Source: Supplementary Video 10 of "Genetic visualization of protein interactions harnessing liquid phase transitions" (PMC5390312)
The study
The authors develop a genetically encoded fluorescent method for watching protein-protein interactions in living cells. In the version used here, a protein of interest is fused to two tags in one construct: mAG1, a monomeric green fluorescent protein, and PB1, a p62 domain that self-associates into chains. If the protein of interest pairs with itself, the molecules should be crosslinked and the green signal concentrated into spots; if not, it should stay diffuse.

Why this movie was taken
It tests the method on ERK2, whose pairing in living cells is debated. A Cos-7 cell transiently expressing ERK2-mAG1-PB1 is filmed; green is the fusion protein. It is a single panel. EGF (50 ng/mL) is added at 00:00. The printed clock (min:sec) runs from -19:46 to 55:52 over 296 frames, about 15 s apart on average (the legend says approximately 10 s). No scale bar is visible in the supplied frames.

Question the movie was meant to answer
Does the distribution of the ERK2 fusion protein in the cell change after EGF, and if so when, where, and how does it behave over time?

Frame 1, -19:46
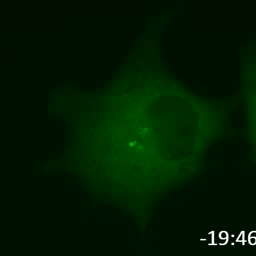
ERK2 is the last kinase of the EGF receptor-Ras-Raf-MEK cascade. In other work, resting ERK2 is largely held in the cytoplasm, partly by binding MEK; EGF makes MEK phosphorylate it within minutes, and much of it then enters the nucleus. Whether active ERK2 also pairs with itself is the disputed step. Here PB1 links the fusion proteins into chains through one end, so any ERK2-ERK2 contact would tie chains together into a network and condense mAG1 into spots. ERK2 meeting different partners, without bridging chains, should leave the signal diffuse.

Nearly 20 minutes before EGF, this Cos-7 cell is in the uncrosslinked state: the fusion fills the cytoplasm smoothly out into the protrusions, while the large oval nucleus is clearly dimmer. Cytoplasmic anchoring could explain that exclusion, but the fusion is roughly twice the mass of ERK2 and PB1 chains are larger still, so slow passage through nuclear pores probably contributes.

A few bright foci already sit beside the nucleus. They may be aggregated fusion, material in lysosomes or autophagic bodies, or a little basal ERK2 pairing; the frame cannot distinguish these. They are the baseline against which any EGF-induced spots must be judged.

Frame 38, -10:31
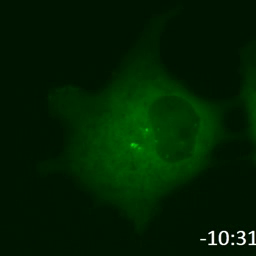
ERK2 remains essentially uncrosslinked as the unstimulated baseline continues: over nine minutes the fusion stays smooth through the cytoplasm and dimmer in the nucleus, with no wave of new cytoplasmic spots. Imaging and resting signalling alone therefore have not triggered widespread condensation.

The foci beside the nucleus persist and only rearrange locally, the largest now resolving into adjacent spots. Such lasting, confined bodies fit stable aggregates or organelle-held material better than brief ERK2 contacts, though stable basal pairing is still possible.

A few tiny dots also become clearer within or along the nuclear outline from about -15 min; one was already faintly present. They may be small fusion assemblies in the nucleus, or in cytoplasm above or below it, and a slight focus change could have revealed them. Since they precede EGF, they join the baseline. The broad protrusion away from the nucleus develops a brighter rim, probably ordinary membrane ruffling that thickens the cytoplasm there, not ERK2 recruitment.

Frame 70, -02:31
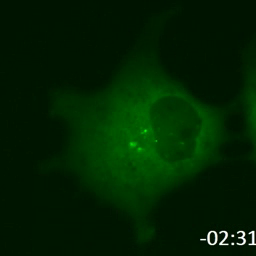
ERK2 stays largely uncrosslinked up to the last minutes before EGF: the fusion is still smooth through the cytoplasm, the nucleus remains dimmer, and no field of new spots has formed. The pre-stimulus record now covers about 17 minutes, so a widespread change soon after EGF would be hard to put down to slow drift.

The foci beside the nucleus persist, with the paired bodies moving slightly apart. Such slow, local movement suits assemblies caged in crowded cytoplasm or attached to organelles. Of the tiny dots over the nucleus, one at its edge and one inside its outline sharpen while a lower one fades, so they probably move in depth or shift in focus, with no clear net assembly.

The cell edge is active without added EGF. The broad protrusion loses its bright rim, supporting a passing ruffle, while the narrow protrusion below the nucleus develops a small widened tip from about -05:16, probably local actin-driven spreading. Later edge movement alone therefore cannot be read as an EGF response.

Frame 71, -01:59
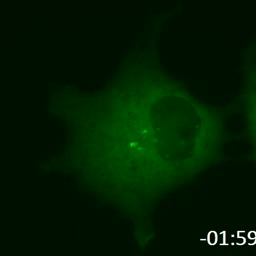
ERK2 stays uncrosslinked with about two minutes left before EGF: the fusion is still diffuse in the cytoplasm and dimmer in the nucleus, and the foci beside the nucleus hold their places. The real change over these 32 seconds is probably in which depth of the cell is in focus. The thin protrusions gain crisper edges and small dark gaps show in the cytoplasm, probably organelles that exclude the fusion, as expected if the focal plane moved closer to the substrate.

The tiny dots over the nucleus fit this. The two that were sharp fade together, while others near both sides and the lower edge sharpen. They probably sit at different depths, some perhaps in cytoplasm under or over the nucleus, so their exchange is not evidence of ERK2 pairing or unpairing. The slight dimming is shared by cytoplasm, nucleus and background, so it does not indicate loss or relocation of the fusion.

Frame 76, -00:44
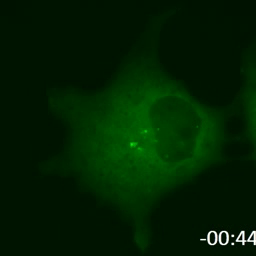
ERK2 is still uncrosslinked in what is nearly the last frame before EGF: the fusion stays smooth through the cytoplasm and dimmer in the nucleus, and the foci beside the nucleus keep their places and approximate brightness. Several tiny dots over the nucleus also stay put for over a minute, so they are probably anchored or caged assemblies; their persistence argues against brief ERK2 contacts but does not exclude stable pairing. The slight overall brightening includes cell-free areas, so it is not new fusion protein.

The cytoplasm along the lower nuclear border becomes more sharply defined, probably because the nucleus or focal depth shifted slightly, as no new foci form there. The narrow protrusion below loses the small side flare at its tip by about -01:29 and becomes slimmer. This probably reflects local retraction after its earlier spreading, another reminder that the resting cell's edge is dynamic without added EGF.

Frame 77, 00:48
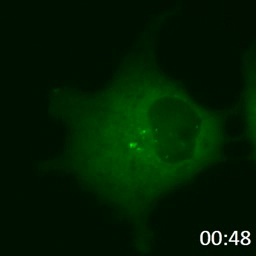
ERK2 has not visibly responded 48 s after EGF: the fusion stays diffuse in the cytoplasm and dimmer in the nucleus, and the foci beside and over the nucleus are the baseline ones, barely moved. That is no evidence against an EGF effect. In other cells, EGF receptors are phosphorylated within seconds, but the signal must still pass through Ras, Raf and MEK, and ERK phosphorylation and nuclear entry usually take a few minutes.

The visible change is at the cell edge. A small bright patch appears at the outer corner of the broad protrusion, while the tip of the narrow protrusion below the nucleus becomes dimmer and more diffuse. The patch is probably a fold or ruffle holding more cytoplasm. EGF can trigger ruffling this fast through Rac and PI3-kinase, but this edge also ruffled before stimulation, and local fusion assembly cannot be excluded. The tip may have thinned or left focus.

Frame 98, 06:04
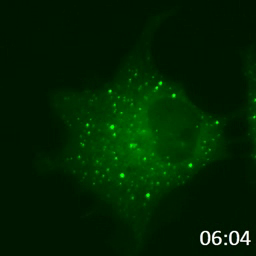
EGF has switched ERK2 from a diffuse to a condensed state. A few faint cytoplasmic spots appear by 01:33-01:48, brighten almost in place, and are joined by many smaller ones from about 03:18, until spots fill the cytoplasm by 06:04. The earliest remain the largest, and as the many small ones form the diffuse signal falls by roughly a tenth in the outer and upper cytoplasm, though hardly beside the nucleus, so soluble fusion is probably nucleating and feeding new assemblies. The neighbouring cell also forms spots, and 20 quiet minutes beforehand argue against drift.

The timing fits MEK activating ERK2, perhaps releasing it to pair and tie PB1 chains into networks. A scaffold bridging two ERK2 molecules, or capture on endosomes carrying EGF receptors, remains possible.

The irregular perinuclear body does not grow, and the two smaller old foci near it lose about half their contrast. They may give fusion up to the new assemblies or slip out of focus, but they clearly do not seed the response. No comparable spots form in the nucleus. Its diffuse signal stays level, so the weaker contrast with nearby cytoplasm reflects cytoplasmic depletion rather than visible net ERK2 entry, although overlying cytoplasm could hide a small gain.

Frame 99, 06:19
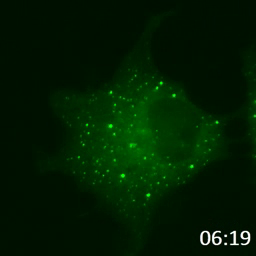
ERK2 stays condensed in the cytoplasm, with no clear further assembly in these 15 s. The larger spots keep about the same size and brightness, and the diffuse pool between them does not visibly fall further. That fits growth over minutes, but the interval is too short to show whether assembly has stopped.

The condensed spots are not rigidly fixed. Several large ones shift by less than about their own width, in different directions, so this is not whole-cell drift. Many small ones rearrange more, too much to match every spot between frames. This probably reflects thermal jostling in crowded cytoplasm, where small assemblies move more freely, though some could be riding on organelles. No large spots merge and none stream toward the nucleus.

A few faint spots near the base of the lower protrusion become clearer, but a slight focus change could reveal them. The nucleus still lacks comparable large spots.

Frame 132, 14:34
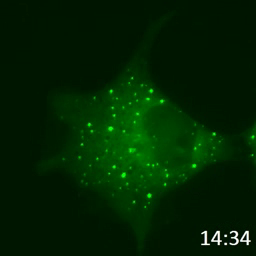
The ERK2 condensates are coarsening: the cytoplasm still holds many small assemblies at 07:49-09:04, but by 14:34 it has fewer, with more medium-sized ones and wider gaps between them. Some of this is fusion. Beside the base of the lower protrusion, two small spots that have jostled against each other become one by about 11:34, and a second pair, side by side for minutes, becomes one brighter spot by 12:49. Yet a small spot touching the largest condensate there stays separate, so contact does not always lead quickly to joining. The biggest spots grow little.

Other small spots fade without a partner. They may shed molecules that larger ones capture, or dissolve as ERK signalling passes its early peak; in single PC12 cells given EGF, that peak comes near 6 min (PMC4670727). The diffuse cytoplasm is no longer dimming and brightens by more than the slight background rise. Since most of this comes after 11:19, as the cell edge draws in, thickening could explain it as well as release. Losses are marked in the thin outer cytoplasm, where focus could contribute.

The nucleus still lacks large condensates. A dark patch inside it, probably a nucleolus, becomes clearer, but this does not establish ERK2 entry.

The margin above the nucleus retracts and straightens, mostly after 11:49, carrying nearby spots inward. That movement probably reflects actomyosin tension or lost adhesion, not directed ERK2 transport.

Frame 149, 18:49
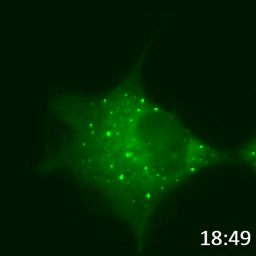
ERK2 is now leaving the condensed state. Small cytoplasmic spots thin out steadily from 14:34 to 18:49, and several medium-sized ones, such as those on the side facing the neighbouring cell, shrink or dim nearly in place while the diffuse cytoplasm brightens around them. Fusion still happens: of three small spots below the nucleus, two join into one brighter spot by 15:49, while the third stays apart and fades. Most losses, however, have no matching growth, so dissolution now outweighs coarsening.

Phosphatases inactivating ERK2, together with receptor downregulation, could loosen ERK2 contacts and free PB1 chains; this movie does not measure phosphorylation. The irregular perinuclear body hardly changes, supporting a different, stable kind of assembly.

The margin above the nucleus keeps drawing inward, shifting the nucleus and spots with it, as the upper protrusion thins. Thicker cytoplasm probably adds to the diffuse brightening, so released fusion cannot explain it alone. The nucleus still stays dimmer than the cytoplasm, with no large condensates.

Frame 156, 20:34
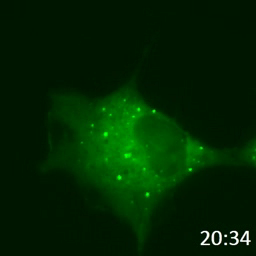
ERK2 continues to leave the condensed state, and the loss now reaches medium-sized assemblies. Over 105 s several spots in the upper cytoplasm and the one below the irregular perinuclear body shrink or dim gradually, while many of the smallest fade into the diffuse pool. Two spots near the upper nuclear border are carried close together but stay separate, so merging does not explain their shrinkage. Gradual loss fits molecules escaping from the networks faster than they rejoin, with smaller assemblies disappearing first. The largest round spots shrink little, and the irregular body again barely changes.

The upper margin still retracts: spots there move inward together while those low in the cell barely shift, and the upper protrusion thins further. This probably reflects local contraction or lost adhesion, and thickening could again add to the diffuse signal. Between the two protrusions farthest from the nucleus, a thin curved edge becomes clearer, probably a ruffle or folded lamella. The nucleus shows no clear gain of fusion.

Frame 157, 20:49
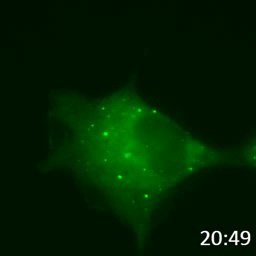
ERK2 probably continues to dissolve slowly, but these 15 s cannot be read as a sudden burst of it. Several small and medium spots dim or blur at once, including one near the top of the cytoplasm, one beside the upper nucleus and one at the base of the bridge to the neighbouring cell. Yet the irregular perinuclear body, stable until now, also looks smaller and dimmer, and the thin upper protrusion and curved lamella edge fade together. Such a shared step fits a small focus or image-quality change better than fast network breakdown.

A spot below and to the side of the irregular body becomes sharper meanwhile, so the losses are not uniform. The large round condensates persist, as expected if they release molecules slowly. Some spots shift slightly in different directions, including the one above the lower protrusion, which fits local jostling rather than directed transport. The nucleus gains no visible fusion, and the diffuse cytoplasm shows no matching rise.

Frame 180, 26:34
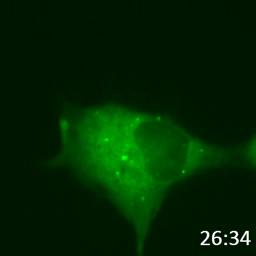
ERK2 has now nearly returned to the diffuse state, and dissolution has reached the largest EGF-induced condensates. The round ones on the cytoplasmic side away from the nucleus and above the lower protrusion, already losing contrast at the start, are still prominent at 22:49 but shrink steadily and nearly in place to small points by 26:34, while most smaller spots vanish. The neighbouring cell also loses its visible spots. Shrinkage without mergers fits networks losing ERK2 crosslinks and shedding PB1 chains, probably as ERK2 is inactivated. The irregular perinuclear body is compact and bright again, so its dip at 20:49 was probably a focus effect and it remains a separate, stable assembly.

The diffuse cytoplasm brightens, but the upper margin retracts and its thin protrusion disappears, so thickening contributes alongside released fusion. Summed over the cell, the signal is now also about a third above its level just before EGF, more than redistribution alone should give, so newly made fusion probably adds too. Small dark gaps there are probably fusion-excluding organelles. The nucleus brightens slightly but stays dimmer; overlying cytoplasm could explain that. The curved lamella edge thickens into a bright band and draws inward, probably a folding, retracting lamella rather than ERK2 recruitment.

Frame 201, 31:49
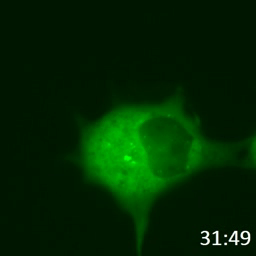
ERK2 has now almost finished returning to the uncrosslinked state, about half an hour after EGF. The last EGF-induced condensates go one after another: the one above the lower protrusion fades by about 28:19-29:19, the one in the mid-cytoplasm dwindles to a faint point, and the one below the irregular body is almost lost by 31:49. The condensate at the nuclear border near the bridge shrinks too, but leaves a faint point in the same place. The irregular body and its small neighbour stay sharp, so focus loss alone is an unlikely cause. This nearly completes a reversible cycle, as expected if ERK2 contacts loosen once signalling declines, leaving baseline-like foci and a few remnants.

The nucleus stays clearly dimmer, so released fusion shows no obvious nuclear accumulation.

The cell meanwhile becomes more compact. The bright lamella band disappears by about 29:19 and the margin away from the nucleus draws in, probably thickening and brightening the cytoplasm. A pointed protrusion grows above the nucleus from about 29:19, and a gap opens in the bridge near the neighbour, so the edge is being remodelled rather than only retracting.

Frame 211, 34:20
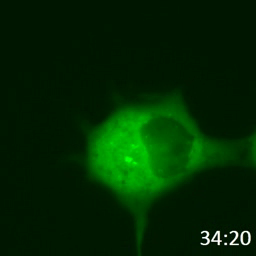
ERK2 stays in the uncrosslinked state, with no second wave of assembly. The last faint condensate in the mid-cytoplasm dims almost to the level of the surrounding fusion by about 33:04 and does not recover, while the irregular perinuclear body and its small neighbours persist. The recovered state therefore holds with EGF presumably still in the medium, as expected if receptor downregulation and ERK phosphatases keep the pathway low, though neither is measured here. The tiny dots at the nuclear border fade or sharpen individually, probably through small depth changes, and the nucleus gains no clear fusion.

The cell edge is remodelling in opposite directions. The margin away from the nucleus keeps drawing in, and the cytoplasm there stays bright, probably because it is thick. Above the nucleus, a faint thin sheet appears beside the pointed protrusion from about 32:19, and that protrusion's base broadens as a small spike beside it disappears. This is probably local lamellipodial spreading, without visible ERK2 condensation.

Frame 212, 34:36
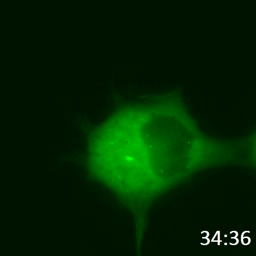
ERK2 stays uncrosslinked; the changes over these 16 s most likely come from a different depth of the cell being in focus, not from assembly or breakdown. The irregular perinuclear body narrows to one elongated spot, its small neighbours disappear, and the dark, fusion-excluding gaps in the cytoplasm blur. At the same moment the edge of the thin sheet above the nucleus and the fine protrusions on the far side become crisper, as expected if focus moved toward the substrate. The EGF-induced condensates took minutes to shrink, so such a sudden loss would be out of character.

Several tiny dots near both sides and the lower border of the nucleus sharpen together. They probably lie low in the cell, some perhaps in cytoplasm beneath the nucleus, so they are not evidence of new ERK2 pairing or nuclear entry. The slight cytoplasmic dimming fits the same shift, and the nucleus remains clearly dimmer than the cytoplasm.

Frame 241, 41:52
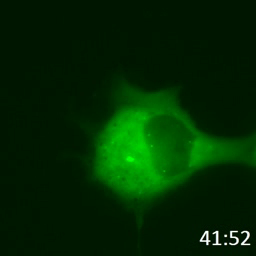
ERK2 stays uncrosslinked through these seven minutes: the fusion remains diffuse in the cytoplasm, the nucleus stays dimmer, and no second wave of condensates forms. A few faint dots in the far cytoplasm sharpen, but some were already present and none grows like the early EGF-induced spots. The irregular perinuclear body persists and looks more compact.

The tiny dots over the nucleus shift slightly with its border while keeping their spacing. That suggests they are attached to the nucleus or its envelope, or caged beside it, rather than newly paired ERK2.

The cell is redistributing its cytoplasm. A second point grows at the upper margin from about 38:21, and by 40:37 a sheet with a concave edge spans the two points, as expected if membrane is stretched between adhesions. Meanwhile the far margin draws in and the lower protrusion thins to a thread. Cytoplasmic brightening, with sharper fusion-excluding gaps, probably reflects cell thickening and focus, not ERK2 assembly.

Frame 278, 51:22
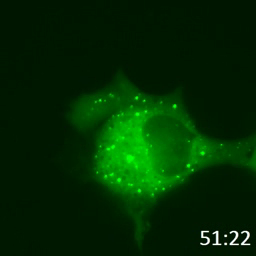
ERK2 has entered a second wave of condensation, with no further EGF addition indicated. Faint cytoplasmic spots begin to stand out from about 43:22, including one at the base of the bridge, and are clear by 44:52-46:37. They brighten almost in place; many smaller ones join from 48:22, filling much of the cytoplasm and the bridge to the neighbour by 51:22. The first to appear again tend to become the largest. One regrows from the faint point left at the nuclear border by a first-wave condensate, and some far-cytoplasmic dots present at 41:52 lie where large spots grow, so remnants and small seeds probably help nucleate the wave.

The recovery was therefore temporary, not lasting shutdown. Single PC12 cells under constant EGF can show transient, oscillating or sustained ERK activity (PMC4670727), so a renewed pulse is plausible; autocrine ligand or imaging stress could also contribute. The cytoplasm is also much richer in fusion than before EGF, which would favour crosslinking, but it was about as bright during the quiet minutes before, so concentration alone does not explain the timing. Gradual growth argues against a focus artefact.

The nucleus again lacks large condensates, and the dots over its interior barely change. The diffuse signal falls by about a quarter in the bridge, though thinning could add to that, while the thick cell body shows no net fall. The upper sheet spreads outward as a broad lobe, starting around when spots emerge, and the lower protrusion thickens. Shared upstream signalling could drive both, but this is only a correlation.

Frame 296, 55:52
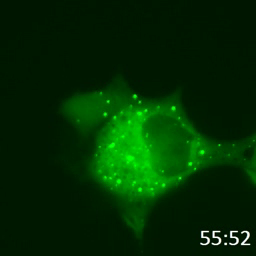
ERK2 stays condensed through the end of the movie, and its second-wave assemblies are now coarsening rather than multiplying. In the upper lobe, a scatter of small spots gives way to a few larger, well-separated ones. In the far cytoplasm, two neighbours come into contact by about 52:22 but still form one elongated, two-lobed body at 55:52. They may be joining slowly, as expected of a viscous crosslinked network, or merely overlapping in depth. Most large condensates persist nearly in place. This resembles the middle of the first cycle, but the recording stops before any clear dissolution, so whether the second wave also reverses is unknown.

One lobe spot shifts toward the cell body after about 55:07, much farther than its neighbours. Actin flow or motor-driven carriage could explain it, but one move cannot decide. The nucleus still gains no large condensates, and the irregular perinuclear body again barely changes.

The lobe extends slightly outward while its upper point draws in. The lower protrusion shortens and widens, with faint streaks that may be folds or actin-supported ridges, so edge remodelling continues alongside condensation.

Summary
ERK2 is the last kinase of the EGF receptor-Ras-Raf-MEK cascade. PB1 links the fusion proteins into chains, so ERK2-ERK2 contacts should tie those chains into condensates. For nearly 20 minutes before EGF, and still at 00:48, the fusion stayed diffuse in the cytoplasm and dimmer in the nucleus, apart from a few foci beside and over the nucleus. Faint cytoplasmic spots appeared by 01:33-01:48, multiplied from about 03:18 and filled the cytoplasm by 06:04 as the diffuse pool dimmed by roughly a tenth outside the perinuclear region. Some then fused; they became fewer by 14:34, shrank nearly in place, and were almost all gone by 31:49, leaving a few faint remnants. The diffuse state held through 34:20 and largely to 41:52. A second wave began to show from about 43:22, partly at a first-wave remnant, was widespread by 51:22 and was still present at 55:52. Rising, falling and returning MEK-ERK activity probably drives these cycles, but phosphorylation was not measured. Meanwhile the cell retracted, rounded up and later spread a new lobe, and its summed fusion signal rose to well above the starting level.

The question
Yes for distribution: the fusion condenses into cytoplasmic spots within about two minutes of EGF, disperses over the next half hour and condenses again from about 43-45 minutes. Frames 00:48, 06:04, 18:49, 34:20 and 55:52 show this clearly, and the quiet baseline argues against drift. The neighbouring cell also gains and loses spots in the first wave. Another ERK2 cell in the study's companion movie, with the same clock, has bright spots by 02:48 and few by 16:34, but shows no second wave to 55:52: the first wave repeats, the second does not. Whether ERK2 pairs directly is answered only partly: scaffolds or endosomes could gather it too, and this movie has no PB1-only, vehicle or pairing-defective control. Net nuclear entry is not seen in the first minutes, when nuclear signal stays level; later changes cannot be separated from cell thickness. Whether the second wave reverses is unknown.

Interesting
First, condensation returns with no further EGF addition indicated. Single PC12 cells under constant EGF can respond with transient, oscillating or sustained ERK activity (PMC4670727), which could explain why only one of the two filmed cells recurs. Autocrine ligand, imaging stress or the higher fusion level could also contribute, though the cytoplasm was about as bright before the wave. I am confident of the recurrence, not its cause. Film many cells with an ERK activity reporter, adding MEK or EGF receptor inhibitor between waves and varying light dose and expression.

Second, large condensates form only in the cytoplasm, although some fusion signal overlies the nucleus. In other work, ERK dimers assemble on cytoplasmic scaffolds and serve extranuclear signalling (PMC11792999). But nuclear fusion may simply be too dilute: the study's drug-dimerized FKBP fusion also forms its spots around dark nuclei. The absence is fairly clear; the reason is a guess. Add a nuclear localization signal, measure nuclear concentration in confocal sections and test whether EGF then makes nuclear spots.

Third, cell shape changes alongside the cycles: the margin retracts after about 11:49, and a lobe spreads around the second wave. Blocking ERK dimerization impairs motility and disrupts actin structures in mammary tumour cells (PMC11792999), so a link is possible. But the baseline edge was already active, and the companion cell changes shape without a second wave, so confidence is low. Correlate edge movement with condensation across cells, with and without MEK, ERK-dimerization or Rac inhibition.

